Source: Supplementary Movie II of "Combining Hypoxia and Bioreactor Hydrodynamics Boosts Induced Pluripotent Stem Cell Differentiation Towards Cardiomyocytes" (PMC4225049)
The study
The authors grow murine iPSCs as floating aggregates in stirred tank or WAVE (rocking bag) bioreactors, and test how oxygen level and type of agitation affect differentiation towards cardiomyocytes.

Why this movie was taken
It documents aggregates from the WAVE bioreactor (4 % oxygen) at day 11, the end of the process, after two days of puromycin. The transgenic αPIG-iPS line carries eGFP and a puromycin resistance gene under the cardiac-specific α-MHC promoter, so green reports cells with that promoter active, and puromycin is used to eliminate the other cells. The authors call the selected aggregates cardiospheres. The file has a brightfield part and a green fluorescence part, shown one after the other; black borders are padding. Magnification 200X; no scale bar or clock, and the frame interval and playback speed are not stated.

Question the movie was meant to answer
What do the aggregates look like and do over time at the end of selection, and how is eGFP distributed in them?

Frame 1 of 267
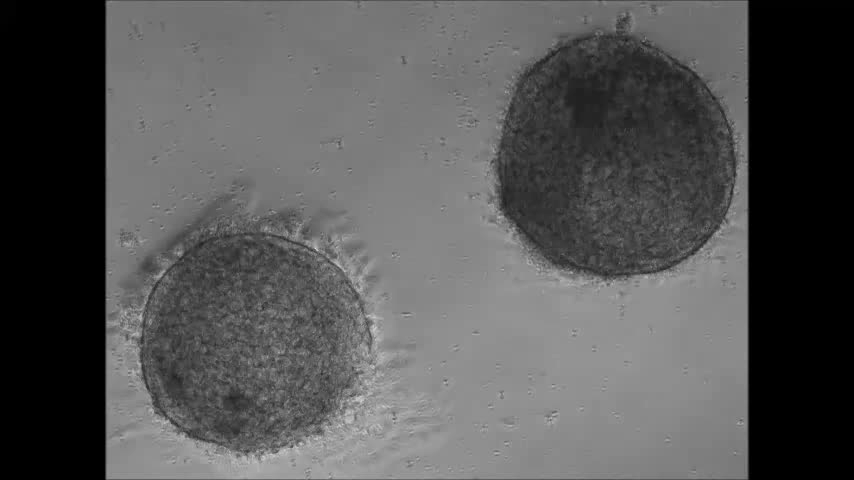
Each of the two spheres is a cardiosphere, an aggregate of mouse iPSC-derived cells that has differentiated in suspension and then spent two days in puromycin. Only cells with an active α-MHC promoter make the resistance enzyme, and they also make eGFP; other cells lose protein synthesis and die. The survivors should therefore be mostly cardiomyocytes. In other work, such cells contract spontaneously: pacemaker-like depolarisations trigger calcium release and sarcomere shortening, and gap junctions spread the excitation so that an aggregate can beat as a unit. The movie can test whether these spheres do so, and whether eGFP fills them evenly or in patches.

At this moment both aggregates are compact and nearly spherical, with a smooth, continuous edge that suggests cells held tightly together by adhesion and surface tension, despite the loss of neighbours. The ragged, granular coat outside that edge, and the small particles scattered around, are probably dead cells and fragments shed during selection, though brightfield cannot prove it. One sphere transmits less light, so it is probably thicker or denser; its darker regions could be packed cells or a dying core. A single brightfield frame shows neither contraction nor promoter activity, so cardiac identity and function are still open.

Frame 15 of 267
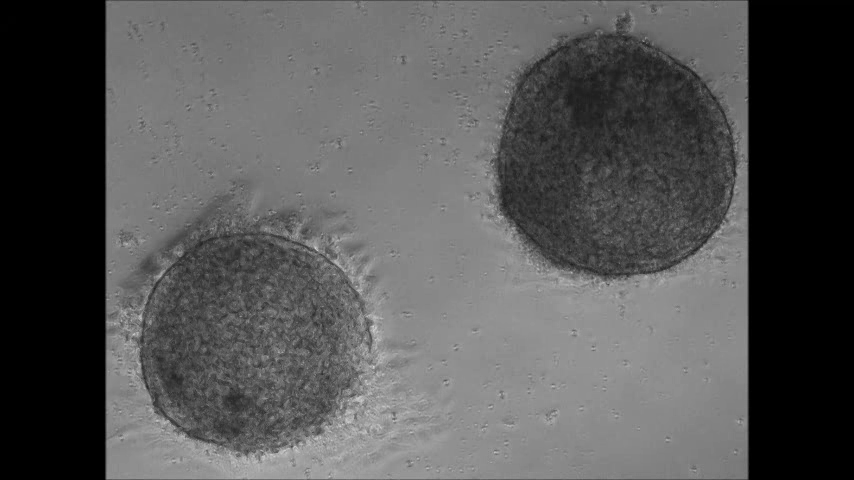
Neither cardiosphere visibly contracts over this interval. Their outlines, the dark regions inside and the attached debris all keep their positions. The fine texture within the paler sphere looks slightly different by the end, but its edge does not clearly move with it, so compression could account for this and I would not call it a beat.

Stillness does not argue against cardiac identity. If these are cardiomyocytes, they may be resting between beats: in other work, calcium is pumped back into the sarcoplasmic reticulum and out of the cell, the sarcomeres relax, and pacemaker-like cells drift slowly toward the next threshold. With the playback speed unknown, this stretch could be shorter than one such pause. Alternatively, the aggregates may be quiescent, perhaps from cooling on the stage, or may shorten too weakly to deform such a compact sphere. Contraction therefore remains untested, and brightfield still says nothing about α-MHC promoter activity.

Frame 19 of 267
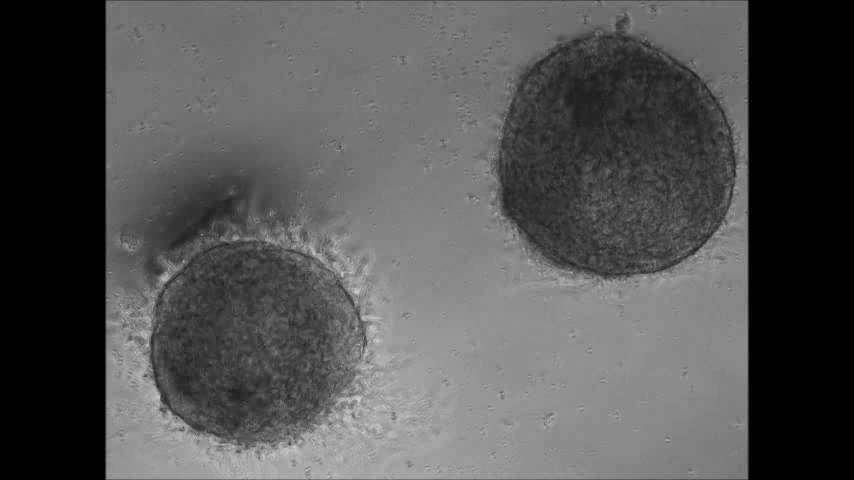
The paler cardiosphere now contracts as a unit. Its opposite edges draw inward together and its outline narrows by roughly 5–7%, beginning slightly and becoming clearest at the end of the interval. Distant debris and the other sphere stay almost still, so stage drift or a general focus change is unlikely. The interior also darkens, probably because the tissue thickens along the light path as it shortens across it, since muscle keeps nearly constant volume. The nearby coat shifts and its shadow deepens, which suggests that the pull reaches attached material.

Underneath, an action potential has probably spread through gap junctions, opening calcium channels and triggering calcium release so that sarcomeres shorten nearly together. This makes the earlier stillness look like a pause between beats, at least for this sphere. The darker sphere shows no clear shortening, so the two are not visibly contracting together. Relaxation and repetition, needed to show rhythmic beating, have not yet been seen.

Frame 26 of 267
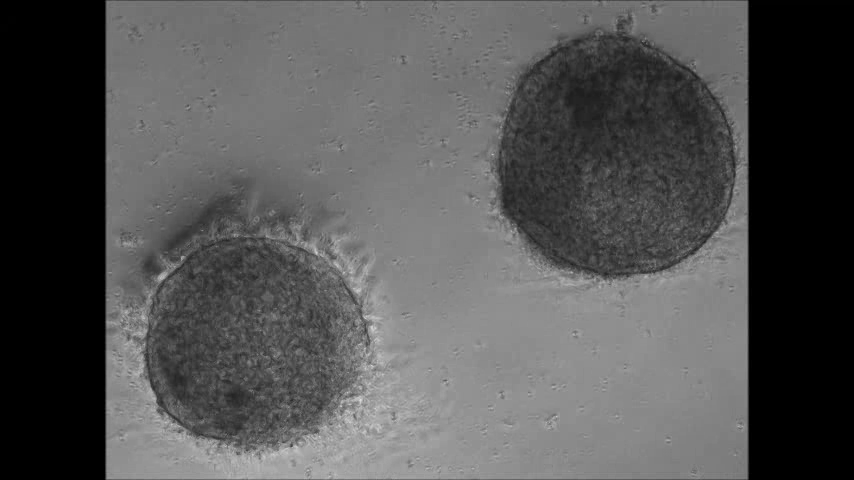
The paler cardiosphere now relaxes most of the way from its first contraction. It stays shortened at first, then its opposite edges move outward together and it widens by roughly 4%, regaining a little over half of the width lost. The release appears as one abrupt step, after which the outline hardly changes, so the sphere is still about 3% narrower than at rest when the interval ends. The interior brightens and the shadow beside the attached coat fades, as expected if the tissue thins along the light path and the pull on the coat eases.

Underneath, many cells have probably repolarised, and calcium is being returned to the sarcoplasmic reticulum by SERCA and expelled by sodium-calcium exchange, so cross-bridges detach. Elastic recoil of the compressed tissue could then restore its shape. This quick reversal fits a muscle twitch better than slow compaction or swelling. The remaining shortening could be cells that have not yet relaxed.

The darker sphere again shows no clear shortening. One beat does not establish rhythm; that needs a second contraction.

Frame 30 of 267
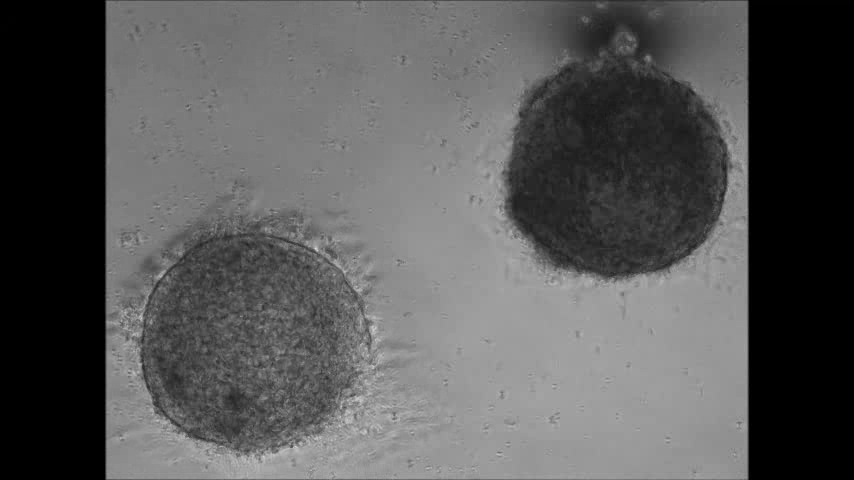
The darker cardiosphere now contracts too, abruptly and more strongly than its neighbour did. It holds its shape until the last step, then narrows by about 8% and shortens by roughly 10% along the other axis, while its interior darkens as expected if the tissue thickens along the light path. The pull is uneven: the side bearing the attached clump moves inward most, dragging the clump with it, while the opposite side barely shifts. That far side may be more tethered or less contractile, though some rolling or a focus change could add to the effect.

The paler sphere finishes relaxing and stays relaxed, so a jolt to the whole field is unlikely. The two spheres therefore contract at different times, probably because each has its own pacemaker cells and no visible cell bridge carries current between them. The darker sphere's earlier stillness now looks like a rest between beats, not a lack of working muscle. Its relaxation, and a second beat in either sphere, remain to be seen.

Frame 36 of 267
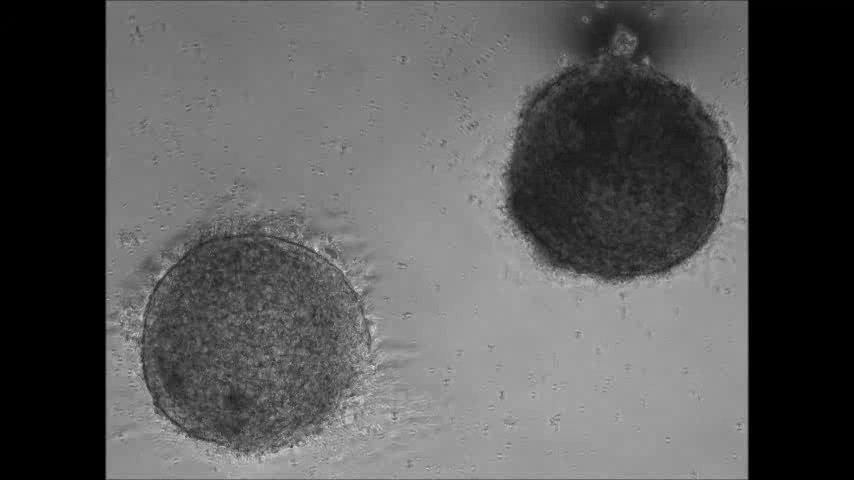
The darker cardiosphere stays contracted through this interval and does not yet relax. Early on it tightens very slightly further: its clump-bearing flank draws in by about another 1%, while the margin opposite the clump shifts outward by about the same amount. After that its outline, the clump and the dark interior hold still, consistent with tissue that remains thickened along the light path. Shortening on one side with a small outward shift on the other suggests that the body also moves slightly toward its less mobile margin.

The sphere is therefore near its peak. Calcium is probably still high enough in many cells to keep cross-bridges cycling. The paler sphere also held its contraction for several frames before letting go quickly, so a hold alone is not abnormal. Neighbouring images are nearly identical here, so part of the hold may be repeated images. A lasting contracture, or a passive roll into a new position, would look similar so far; a full return to the earlier shape would argue against both.

The paler sphere stays relaxed with no second beat, so the two remain out of phase and rhythm is still unproven.

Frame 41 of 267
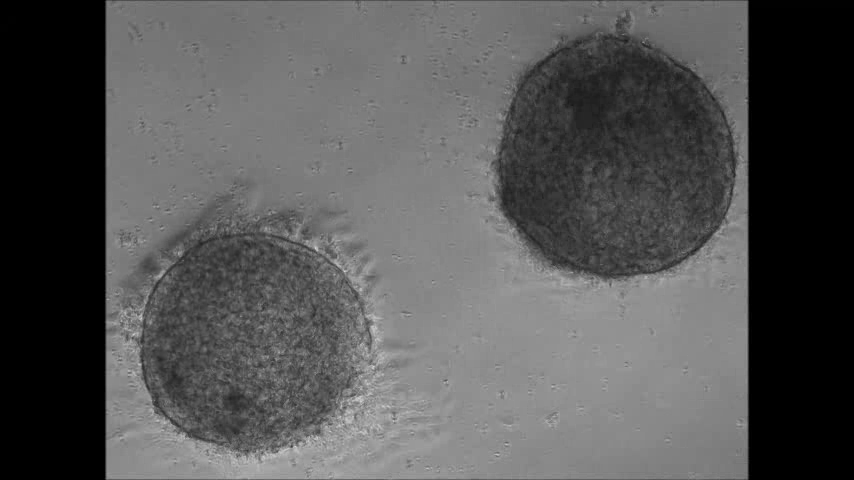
The darker cardiosphere now relaxes, completing its own contraction and release. Most of the recovery comes in the first step; it then hardly changes until a small further expansion at the end. Overall it widens by about 8% and lengthens by about 11%, roughly reversing the earlier shortening, which argues against both a lasting contracture and a passive roll. The side bearing the clump moves outward most, and the clump returns with it, while the opposite margin barely shifts.

Underneath, calcium has probably been cleared from most cells, so cross-bridges detach and the tissue recoils. The interior brightens as it thins, but a compact dark patch remains, so this is probably a denser region or core rather than an effect of contraction. Because neighbouring frames look nearly identical, some apparent holds may be repeated images, so I would not read twitch kinetics from them.

The paler sphere stays relaxed. Each aggregate has now shown one independent cycle, but neither has repeated it.

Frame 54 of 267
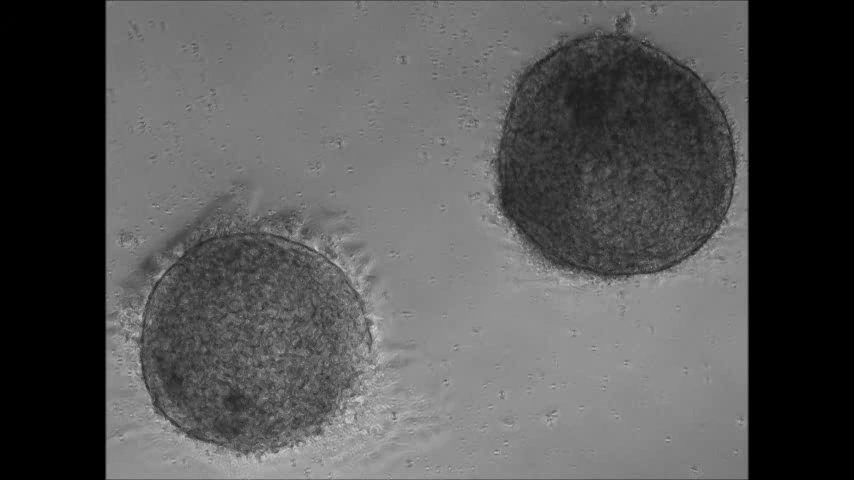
Both cardiospheres are now at rest. Neither outline shortens, the darker sphere's clump stays where relaxation left it, and the small changes in interior texture occur without edge movement, so I would not call them contraction. The darker sphere's relaxation therefore looks complete: its tissue has settled at a stable resting size rather than continuing to creep outward. Its dense patch also persists through this rest, which supports a fixed thick or compact region rather than residual shortening.

Underneath, calcium is probably low and few cross-bridges are attached, while any pacemaker-like cells drift slowly back toward threshold. The paler sphere has now gone about 38 frames since its contraction began without a second one, so its cycle, if it has one, is longer than that. Slow pacing, perhaps from cooling, or irregular firing would both fit. A second contraction in either sphere is still needed to show repeated beating.

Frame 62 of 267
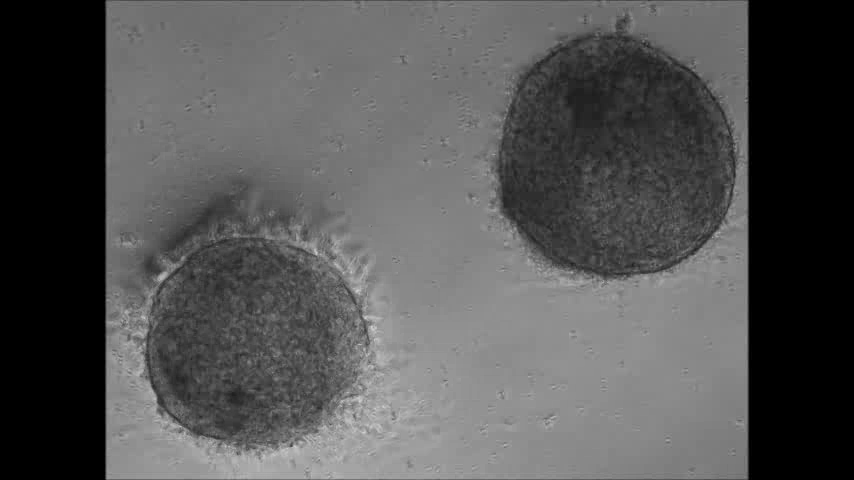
The paler cardiosphere contracts a second time, which shows that its cells can re-excite after rest. Its edge begins to draw inward just after the start, and by mid-interval the sphere has narrowed by about 7%. It holds that shape, then starts to relax at the end, recovering roughly half the lost width. As in the first contraction, the interior darkens and the shadow by the attached coat deepens; both changes are now easing.

The repeat is similar in size and form, so the first contraction was not an isolated event. Calcium stores have probably refilled and excitable channels recovered during the pause, allowing pacemaker-like cells to trigger another action potential that spreads through the aggregate. The two beats began about 39 frames apart, but a single interval cannot show whether the rhythm is regular.

The darker sphere stays at rest, further evidence that the two are paced separately. It has yet to repeat its own contraction.

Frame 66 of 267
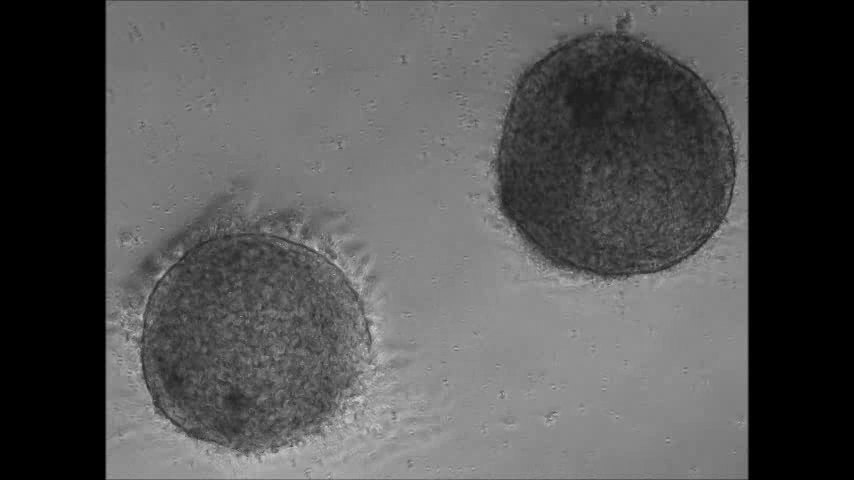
The paler cardiosphere now finishes, or nearly finishes, relaxing from its second contraction, so it has gone through the full contract-and-release cycle twice. It keeps its half-relaxed shape until the last step, then expands by about 3–4% along both axes, close to its earlier resting size. The interior brightens and the shadow beside the coat fades, as they did after the first beat, so the tissue is probably thinning along the light path again as calcium is cleared, cross-bridges detach and the aggregate recoils. Expansion in all directions fits release of a whole-aggregate contraction better than drift or rolling.

The pause halfway need not mean two groups of cells relaxing in turn, because the intervening frames look nearly identical and may be repeated images. The return to a similar size after each beat argues against progressive compaction or contracture.

The darker sphere stays at rest, with no clear shortening, and has still not repeated its contraction.

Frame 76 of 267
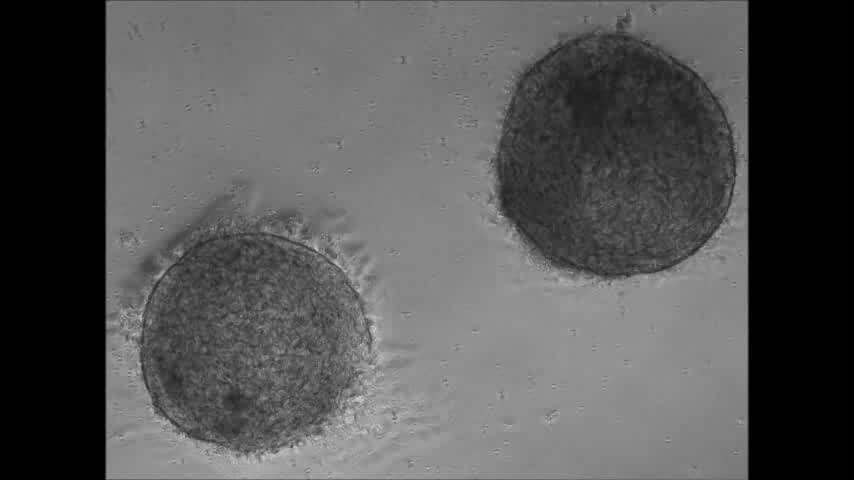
Both cardiospheres are now at rest. The paler sphere keeps the size it reached after its second beat, apart from a possible last expansion of less than 1%, so its relaxation looks complete, and its two small dark patches stay in place. Its cells have probably restored low calcium and detached most cross-bridges, while ion channels recover and pacemaker-like cells move toward the next threshold. The blurring of its interior at the end comes without edge movement and is probably compression, not contraction.

The darker sphere's outline and clump also stay put. About 46 frames have passed since its contraction began, already longer than the 39 frames between the paler sphere's beats. The two therefore differ in interval as well as timing, which supports separate pacemakers. The darker sphere may fire more slowly or irregularly, but with only one contraction seen, its repeated beating is still unproven.

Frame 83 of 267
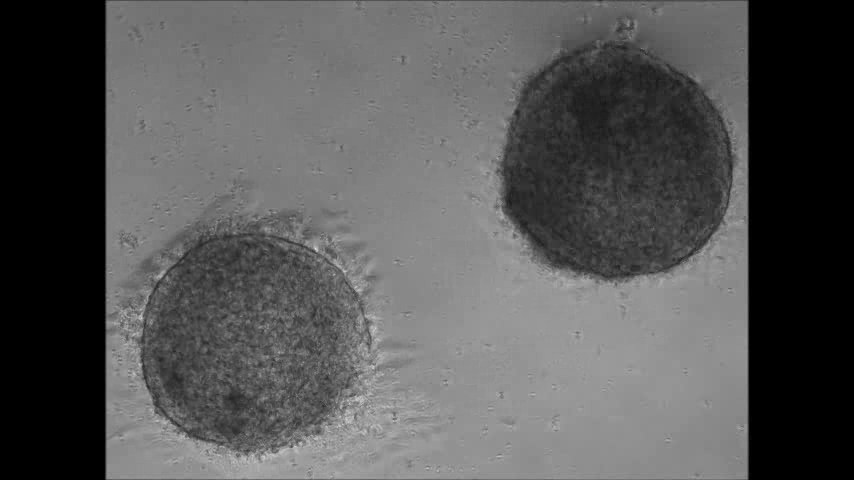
The darker cardiosphere now contracts a second time, so both aggregates have shown repeated beating. It first narrows and shortens by about 7%, then within a few frames tightens to a peak of about 9% narrower and 10% shorter. The side bearing the clump again pulls in most, while the opposite margin barely shifts. The sphere stays dark and contracted until the last step, when it brightens and regains over half the lost size. The repeated uneven pull suggests a lasting difference across the aggregate, in tethering or in the distribution of contractile tissue, rather than accidental rolling.

Underneath, an action potential has probably spread through the aggregate again and released calcium; cross-bridges are now detaching in many cells.

The paler sphere stays at rest. The darker sphere's beats began about 47 frames apart, against 39 for the paler one, and its lag behind the paler sphere's beat grew from about 14 to about 22 frames. That drift argues against a fixed conduction delay and supports separate pacemakers, though regularity still needs more beats.

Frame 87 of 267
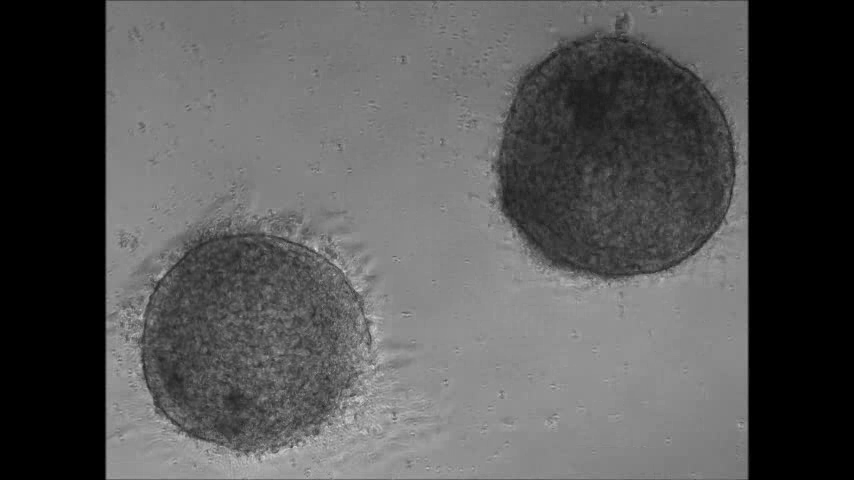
The darker cardiosphere finishes, or nearly finishes, relaxing from its second contraction, so both aggregates have now gone through contraction and release twice. It keeps its partly relaxed size until the last step, then widens and lengthens by about 3–4% and brightens, as expected if the tissue thins along the light path. The clump-bearing side again moves outward most, and the dense patch stands out again once the surrounding tissue clears, so that patch looks like a lasting feature of the aggregate.

Underneath, calcium is probably being cleared from the remaining active cells, letting cross-bridges detach and the tissue recoil. The opposite margin shifts very slightly toward the clump side, so a small movement of the whole body may accompany this recoil. The apparent halfway pause may again be repeated images.

The paler sphere stays at rest, about 30 frames after its second beat began. A third beat within roughly the next ten frames would support a regular rhythm.

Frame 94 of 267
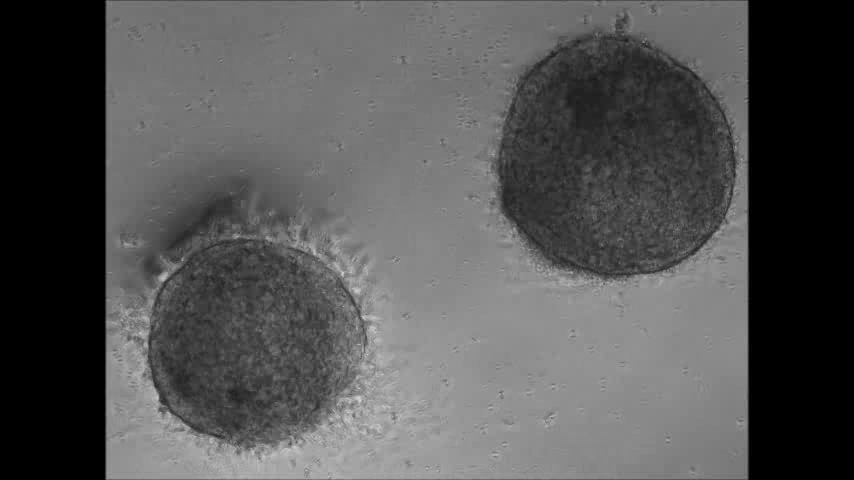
The paler cardiosphere contracts a third time, about 39 frames after its second beat began. This matches the earlier interval of 39 frames, within the few frames that separate distinct images, so the movie now supports a fairly regular rhythm in this aggregate. The sphere stays at its resting size until the last step, then narrows by about 5–6% and shortens slightly less along the other axis. Its interior darkens, and the shadow beside the coat deepens sharply, probably because the contraction tugs on and tilts attached material, bending the light.

Such regular timing suggests that pacemaker-like cells repeatedly drift to threshold at a similar rate. In mouse stem-cell-derived cardiomyocytes, spontaneous beating depends on L-type calcium channels and sodium-calcium exchange, and is tuned by calcium release from the sarcoplasmic reticulum and by the pacemaker current (PMC6042741). The similar shortening each time suggests that calcium stores refill between beats and that excitation spreads through most of the tissue.

The darker sphere remains at rest, with its second relaxation complete, so the neighbour's beat again fails to trigger it. A third beat there is needed to judge its own regularity.

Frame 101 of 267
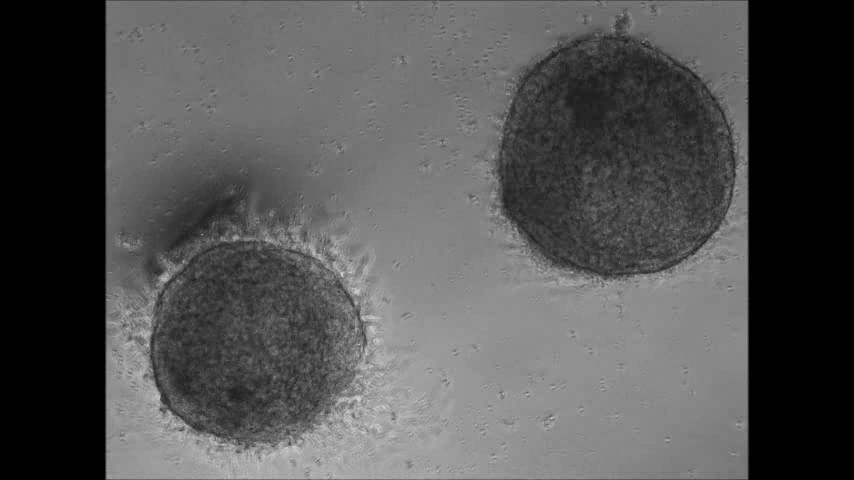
The paler cardiosphere completes the shortening phase of its third beat and stays contracted. It first holds the size it had reached, then in a single step draws in by about another 2% in width and slightly less along the other axis, with no clear change afterward. The 5–6% narrowing in the last note was therefore not yet the peak; the total of about 7–8% is close to the second beat, which supports a similar force each time. The shadow beside the attached coat stays deep, consistent with continued tension on it.

In the cells, calcium is probably still high enough to keep cross-bridges cycling. The two-step shortening could reflect excitation reaching some cells later, but near-identical neighbouring frames suggest a slow camera sampling one smooth contraction. Relaxation has not begun visibly.

The darker sphere stays at rest, about 24 frames after its second beat began. If its 47-frame interval repeats, its next beat should come near frame 125.

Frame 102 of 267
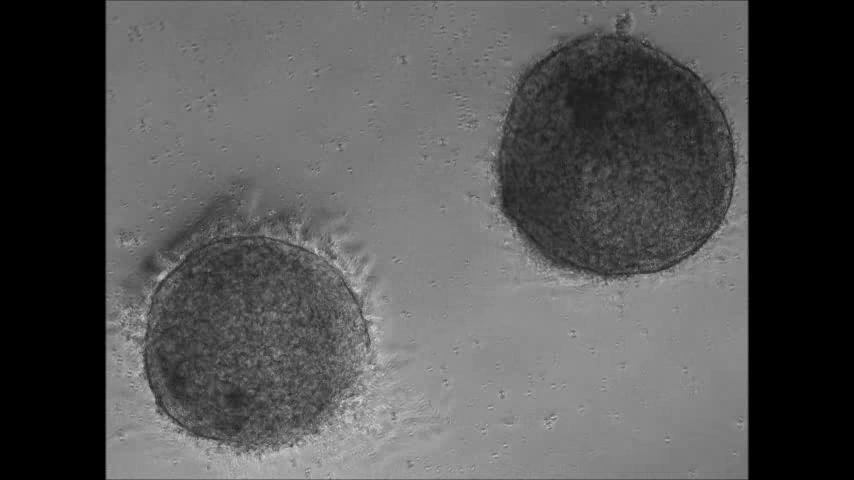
The paler cardiosphere now relaxes from its third beat, releasing most of its shortening within a single frame step. Its opposite edges move outward together, widening it by about 5% and lengthening it by about 4%, so it recovers roughly two thirds of the lost width. The interior brightens and the shadow beside the attached coat shrinks and fades, consistent with tissue thinning along the light path and easing its pull on the coat.

Calcium has probably fallen far enough in most cells for cross-bridges to detach almost together, letting the compressed tissue recoil. The release again comes within about eight frames of the beat's onset, much as before, which suggests similar excitation and calcium removal each time and argues against a developing contracture. The remaining deficit could be cells still relaxing, as after the second beat.

The darker sphere stays at rest, so its neighbour's full contraction has again failed to trigger it.

